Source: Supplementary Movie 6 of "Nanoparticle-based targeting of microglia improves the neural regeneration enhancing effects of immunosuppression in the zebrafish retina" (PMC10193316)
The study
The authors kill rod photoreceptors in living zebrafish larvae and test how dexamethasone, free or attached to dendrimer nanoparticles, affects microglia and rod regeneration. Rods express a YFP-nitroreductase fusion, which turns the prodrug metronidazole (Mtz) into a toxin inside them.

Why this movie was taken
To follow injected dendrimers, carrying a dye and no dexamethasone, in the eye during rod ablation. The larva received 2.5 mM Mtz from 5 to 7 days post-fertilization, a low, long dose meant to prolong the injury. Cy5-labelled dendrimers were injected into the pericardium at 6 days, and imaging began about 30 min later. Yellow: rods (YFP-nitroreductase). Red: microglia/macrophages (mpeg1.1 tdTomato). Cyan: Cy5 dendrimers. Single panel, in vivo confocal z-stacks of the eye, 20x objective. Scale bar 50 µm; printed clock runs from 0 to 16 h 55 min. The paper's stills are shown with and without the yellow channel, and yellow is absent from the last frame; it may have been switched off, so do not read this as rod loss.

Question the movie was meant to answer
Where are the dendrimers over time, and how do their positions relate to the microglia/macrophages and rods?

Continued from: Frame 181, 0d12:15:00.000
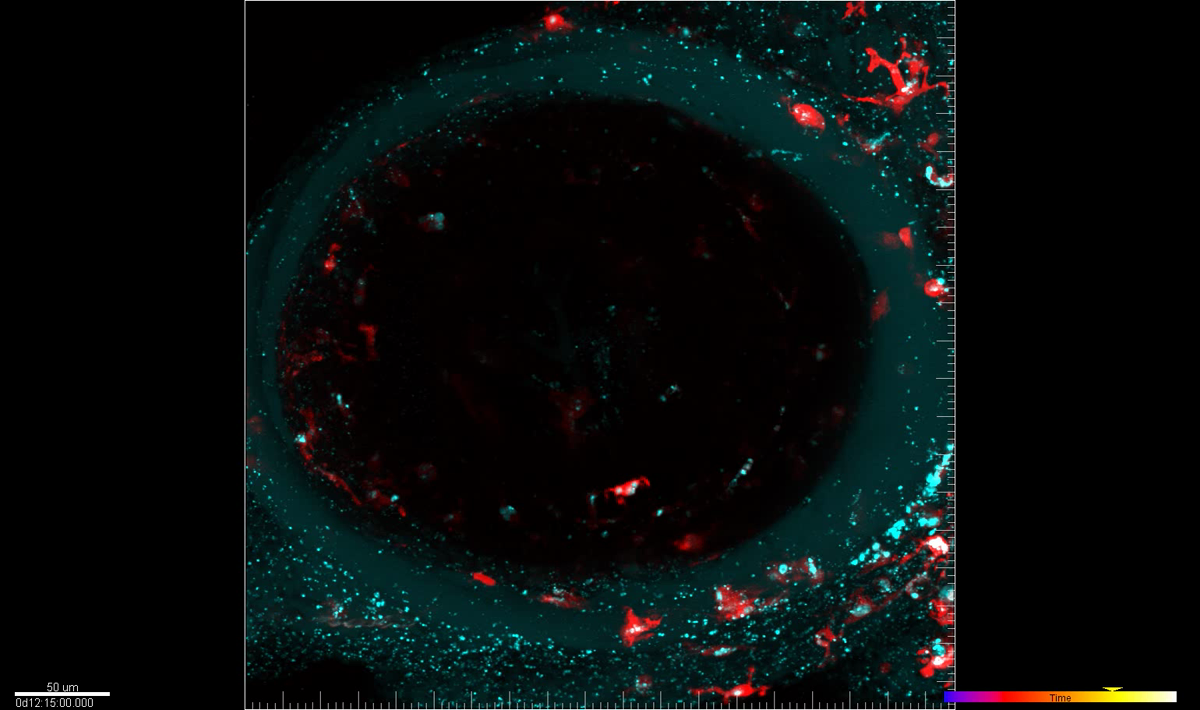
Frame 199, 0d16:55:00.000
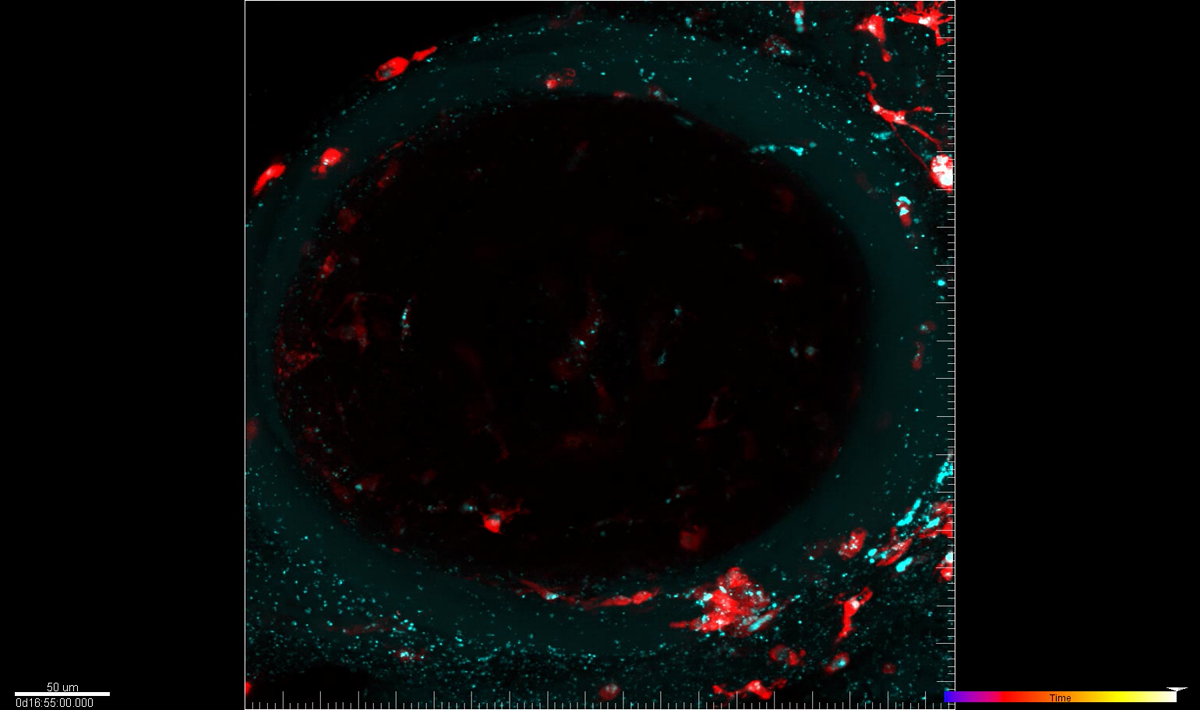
A mobile phagocyte works along the rod patch while a settled neighbour holds its post. At 12 h 50 min only a slender, dim tdTomato-positive cell lies on the patch's lens side, about midway in time and place between the earlier Cy5-rich cell and the branched one at 13 h 25 min; another Cy5-rich body lies nearly 40 µm back behind the lens. The slender cell makes one continuous journey plausible, but the Cy5 cargo could instead have stayed with the other. From 14 h 35 to 15 h 45 min the phagocyte sits compact around a bright core, which is stored dendrimer since it shows without YFP, and it carries a weaker Cy5 store farther along by the end. The Cy5-poor cell at the patch edge stays throughout, as expected of resident microglia.

Behind the lens, a phagocyte spreads many spiky processes at 14 h and is gone 35 min later, and a slender one carries Cy5 clumps at 15 h 10 min, then shortens and fades, probably moving between depths.

Outside, Cy5-packed macrophages tighten into a rosette by 15 h 10 min, then spread protrusions. Dendrimer remains mostly periocular; by the end about half of its spot-like signal lies in or within 3 µm of macrophages, with smaller phagocyte-associated amounts in the eye.

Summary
Metronidazole poisons nitroreductase-expressing rods, and phagocytes respond while dendrimers spread through the larva. At the start, about 30 min after injection, Cy5 fills periocular tissue and faintly outlines probable hyaloid vessels behind the lens, consistent with delivery by the blood. tdTomato-positive cells already lie at the dense rod patch, some overlapping Cy5. Periocular macrophages crowd beside it by 2 h 20 min, pack tightest near 3 h, then disperse and patrol, many keeping Cy5 spots; none is clearly seen crossing into the retina. Diffuse Cy5 and fibrous strands fade, probably by clearance with some bleaching or depth shift. Within the retina, a compact Cy5-poor cell, probably a microglia, holds its post throughout, while others remodel along the rods and a mobile phagocyte joins them after 11 h. The patch thins first at the end nearest the eye margin, then, after about 8 h, along its whole length, losing more than half of its YFP-positive area by 16 h 55 min. Some bodies stay bright, so rod death and clearance are likelier than bleaching alone, though a depth shift contributes. From about 12 h, a Cy5-packed macrophage group stays outside the patch.

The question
The movie answers this partly. Dendrimers begin as a broad periocular pool (0 h), then persist mainly as spots and clumps (2 h 20 min, 8 h 10 min, 16 h 55 min). About a quarter of the spot-like periocular signal lies on or within 3 µm of tdTomato-positive cells at the start and about half at the end, while those cells with their surroundings cover only about a seventh of the area. Dendrimer with macrophages therefore outlasts the rest, but much still lies apart from them. Spots recurring within moving cells support uptake. Inside the eye, Cy5 is sparser and declines: some puncta overlap tdTomato-positive cells along the rod patch, clearest with YFP off at 2 h 20 min, and others lie near rods or behind the lens. A few retinal clusters persist for hours and move, one reaching the patch's end by 9 h 20 min with little tdTomato. No general rod labelling or net retinal accumulation is visible. Projection leaves internalization, entry route and some identities unproven, and without an uninjured larva the movie cannot show that rod death directs dendrimers.

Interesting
First, the settled cell at the patch edge stays nearly Cy5-free while neighbours carry spots, and the mobile phagocyte holds dendrimer and, at 16 h 20 min, a separate YFP body. A similar YFP body appears about 20 µm away within the cell 35 min later, so it has probably engulfed rod debris. Microglia may differ in access to dendrimer or in endocytosis. I am fairly sure of the difference, unsure of the cause; intraocular injection with microglia-specific and lysosomal markers would separate these.

Second, Cy5-packed macrophages form a rosette beside the patch and hold it for about five hours. They could be cooperating around debris or aggregates, or fusing. The persistence is clear, the structure uncertain; membrane and nuclear labels with faster imaging would test this, and uninjured or uninjected larvae would reveal the trigger.

Third, macrophages along probable hyaloid vessels carry Cy5, and one may reach the rods near 11 h 40 min. They could take up dendrimer leaving the blood and carry it inward. Microglial precursors use hyaloid vessels to enter the embryonic eye (PMC8651297), so the route is plausible. Vessel association is likely, the journey only moderately supported; photoconverting these cells in larvae with labelled vessels, with and without Mtz, would test it.

